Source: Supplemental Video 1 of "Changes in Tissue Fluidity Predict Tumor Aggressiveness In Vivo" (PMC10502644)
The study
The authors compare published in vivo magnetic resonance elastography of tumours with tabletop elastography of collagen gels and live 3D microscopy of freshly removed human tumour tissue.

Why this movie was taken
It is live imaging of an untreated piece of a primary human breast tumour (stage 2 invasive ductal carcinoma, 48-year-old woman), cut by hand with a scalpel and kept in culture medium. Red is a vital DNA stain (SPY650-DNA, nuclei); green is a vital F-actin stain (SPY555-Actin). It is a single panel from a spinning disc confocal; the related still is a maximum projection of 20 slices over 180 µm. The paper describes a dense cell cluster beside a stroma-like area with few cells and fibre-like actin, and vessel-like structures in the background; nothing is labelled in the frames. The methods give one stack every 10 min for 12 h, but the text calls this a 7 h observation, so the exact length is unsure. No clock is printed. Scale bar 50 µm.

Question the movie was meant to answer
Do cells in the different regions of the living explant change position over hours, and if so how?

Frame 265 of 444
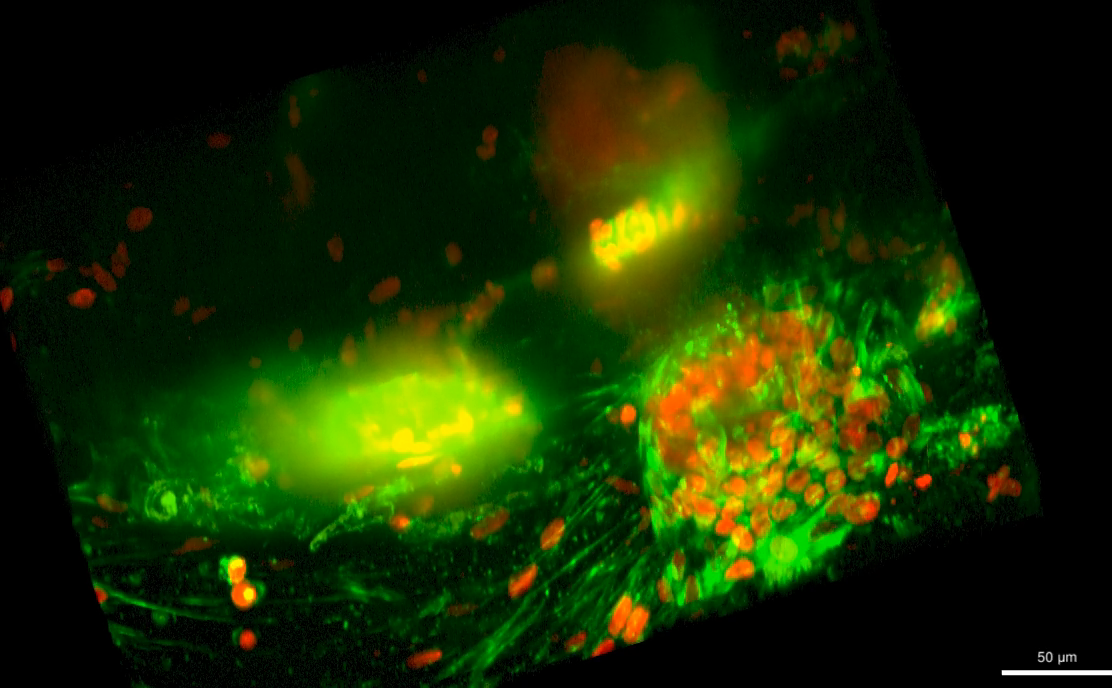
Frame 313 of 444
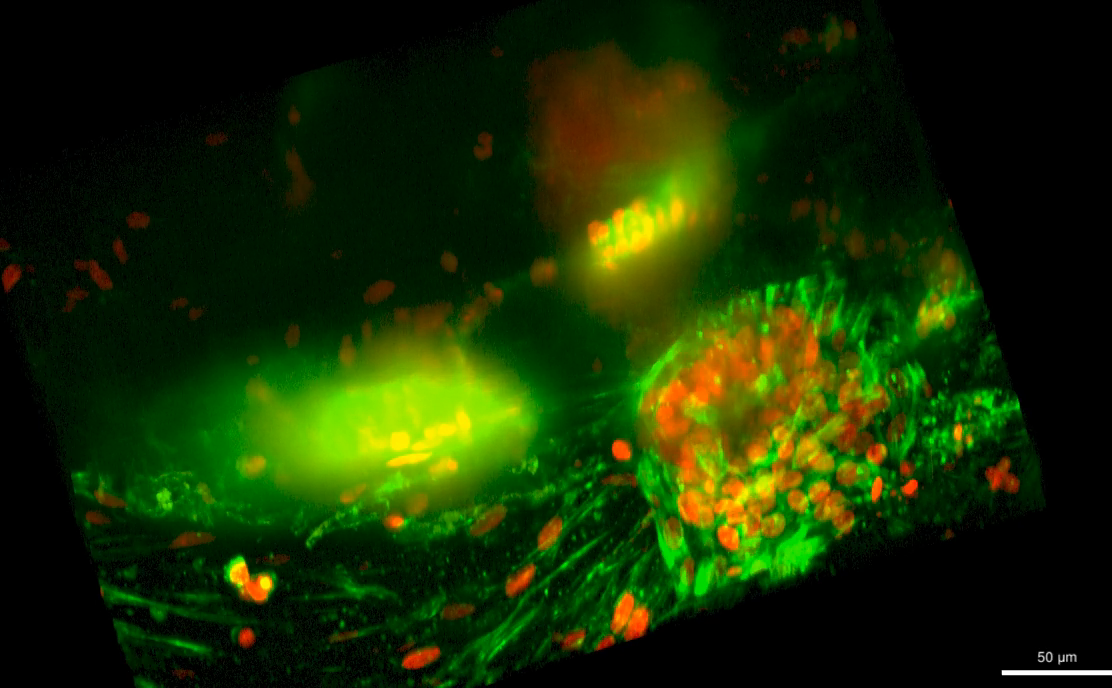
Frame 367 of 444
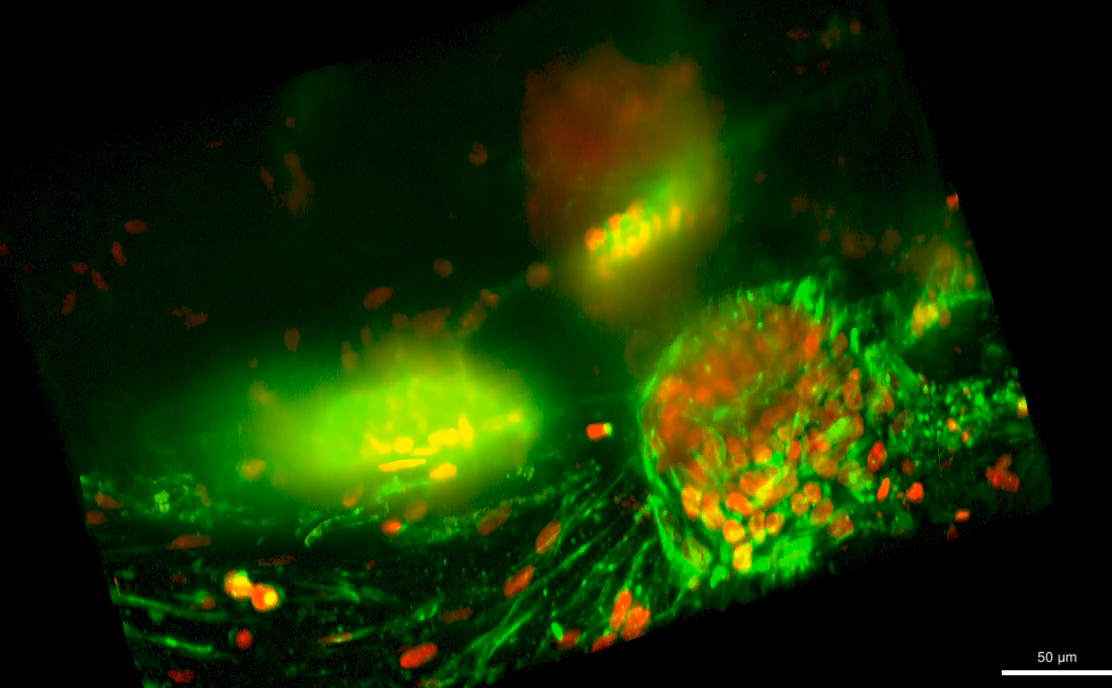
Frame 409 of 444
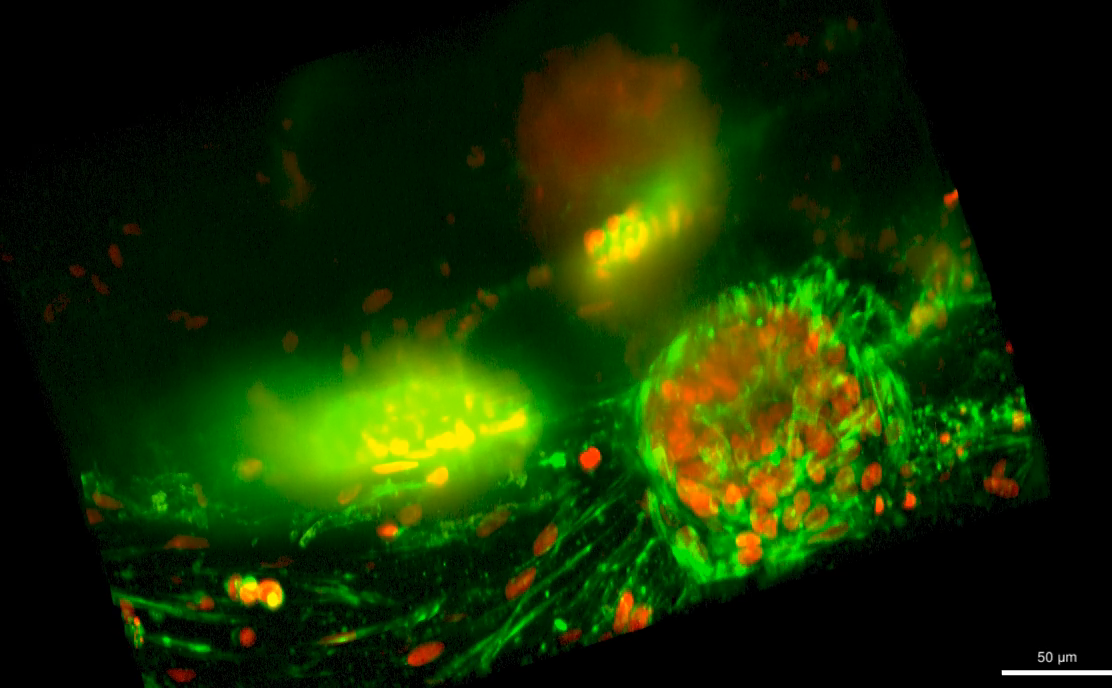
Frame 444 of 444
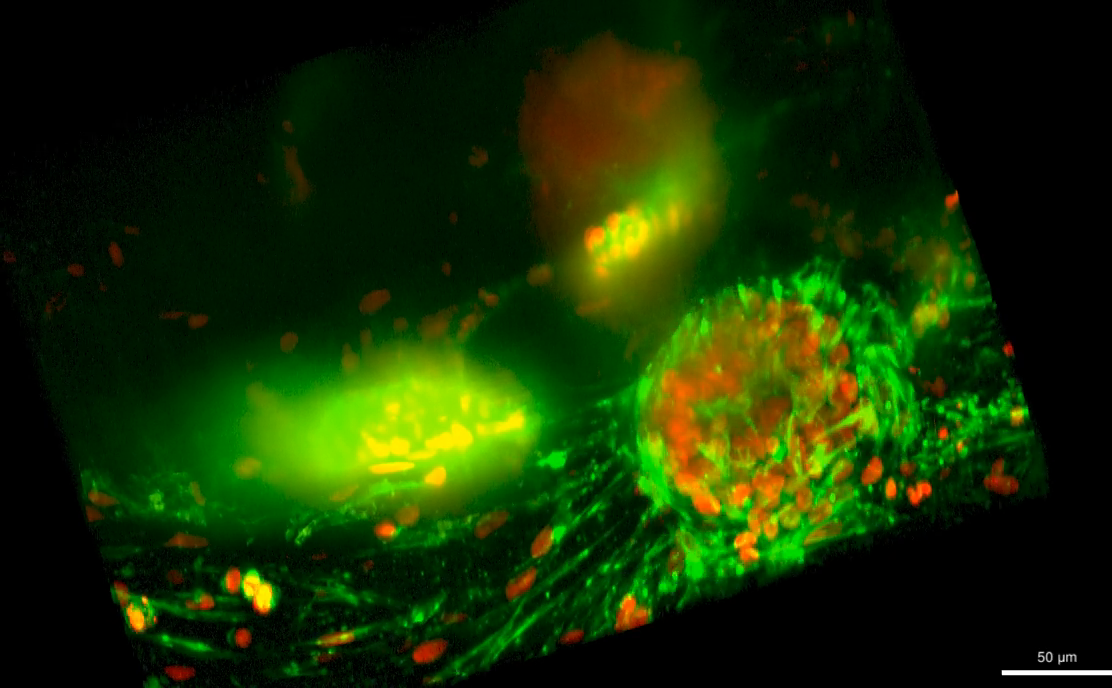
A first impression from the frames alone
Spindle-shaped, actin-rich cells progressively wrap the nest. Seen: early SPY555-actin marks only parts of the rim. Later, spindle-shaped cells with dim elongated nuclei line the lower flank, and thick actin strands gather on the stroma-facing side, until most of the nest is enclosed. Elongated nuclei slide along the flank, so brighter staining is not the whole cause. Established: fibroblasts can form contractile capsules around cancer cell groups, and myoepithelial cells can sheathe ducts. Inference: the untreated explant may be building a sleeve within hours of cutting, as a wound-like response or as a continuing tumour process.

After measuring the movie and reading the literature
Actin strands gather beside a tumour nest
In one living piece of human breast tumour, actin-rich strands built up along one arc of a cell nest over about 12 hours while they thinned on a neighbouring arc, and three followed nuclei moved along the lower edge, but the nest already had a partial rim and the movie does not show a new wrapping all round.

The movie does not show spindle cells wrapping the whole nest. It shows an uneven change in a rim that was already partly there. The decisive tests, depth-registered stacks, cell-type markers and inhibitors, cannot be run on this single rendered panel.

The movie holds 73 stacks, which fits 12 h. By fixed brightness, actin coverage of the rim rises from 0.57 to 0.99, which is what the first reader saw. But the stroma brightens too. With a threshold tied to stroma, coverage is flat or falls. Of 24 overlapping rim windows, 9 rise more than 1.3-fold beyond the stroma, 11 stay level and 4 fall; against a brighter left reference only 4 rise. "Most of the nest" is therefore not supported.

The gain is concentrated at the upper right, where 5 of 5 windows rise 1.56 to 2.81-fold, or up to 4.94-fold with a fixed outline. In the neighbouring right-hand arc 2 of 2 windows fall. Strands were beside that margin from the start and reshape over many stacks. A shift of existing strands with some net gain fits this, but I did not track strands from one arc to the other. The strands at the upper right run near vertical and not along the nest edge, and alignment over the whole rim does not change; only one lower sector aligns late, and noisily.

Three of three nuclei picked by eye on the lower flank moved 12 to 26 um in about two to three hours. So the sliding is seen, but one nucleus is lost near the image edge, and movement along a flank need not add cells to it.

Actin arcs marked the left side and lower flank in frame 1. Histology of the same tumour shows clusters surrounded by fibroblasts, and Figure 3b shows a partly ringed nest. The view also shifts: the stacks are thin, drift-corrected and tilted, box edges move and upper nuclei blur. Part of an existing sheath may simply have come into view.

A wound response is untested; Figure 3b is dated to 36 h of runtime, so imaging may have begun well after cutting. None of three other movies repeats the effect, and none is a clean control. Fibroblast wrapping of cancer spheroids within about a day under pressure is published, as are contractile fibroblast capsules. What is left as new is small: one live human example of uneven rim change, with cell identity unknown.

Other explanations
1. New active wrapping by fibroblasts or myoepithelial cells, about 12%. For: net gain at the upper right and on part of the lower flank (255-270 degrees, x1.52 and x1.38 own; x1.34 and x1.18 fixed), moving nuclei, late S-SE alignment. Against: 15 of 24 windows do not exceed the stroma rise by 1.3 (16 of 24 fixed), coverage flat, whole-shell tangency flat, upper-right strands not tangential, one followed cell lost from view.
2. Mainly a depth or view effect, about 18%. For: stacks 57 um deep with 3 um steps, drift-corrected, rotated render; box edges move and nuclei in the upper nest blur (sharpness 0.079 to 0.059); near-vertical strands could be axial smear (inference). Against: several rim cells are followed stack to stack and right-margin strands reshape gradually.
3. Dye uptake alone, about 5%. For: stroma x1.18-1.27, left field up to x1.80, which removes the gain in most windows. Against: adjacent arcs change in opposite directions.

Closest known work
Nearest: PMC10869726 (opened in passages): under confinement and pressure, fibroblasts spread over cancer spheroids and wrap them in about 24 h; without confinement they do not. Same: cells moving around a cancer cell group over hours. Differs: labelled cell types, capsules, complete wrapping in 3D.
PMC10618488 (opened in passages): CAFs form a contractile capsule around cancer cells in mouse tumours and culture. Differs: identified cells and force measurements.
PMC13684131 (abstract opening only) challenges the CAF-shell idea. PMC7648088 (abstract opening only): fascia fibroblasts swarm after injury; skin, not tumour.
Left as new: only a live record, in one human explant, of uneven rim actin change and flank cell movement; wrapping itself is neither shown nor new. Searches found no direct match.

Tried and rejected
Fixed-threshold coverage (0.57 to 0.99) rejected as proof: stroma-tied thresholds remove the rise. Left-field mean as sole reference set aside because it includes a blurred vessel; a left patch of fine-structure actin is still reported because it weakens the case further. 10-degree bins dropped as erratic; the first smoothed rerun gave no output and was repeated successfully. Track of nucleus A after frame 367 doubles back and is not used. My earlier statement that flank strands generally become tangential was withdrawn: only S-SE did, noisily, and SW-S did not. Lower-flank gain not read as new cells because the image edge moves there. S2 rejected as a clean negative because it fades and blurs.

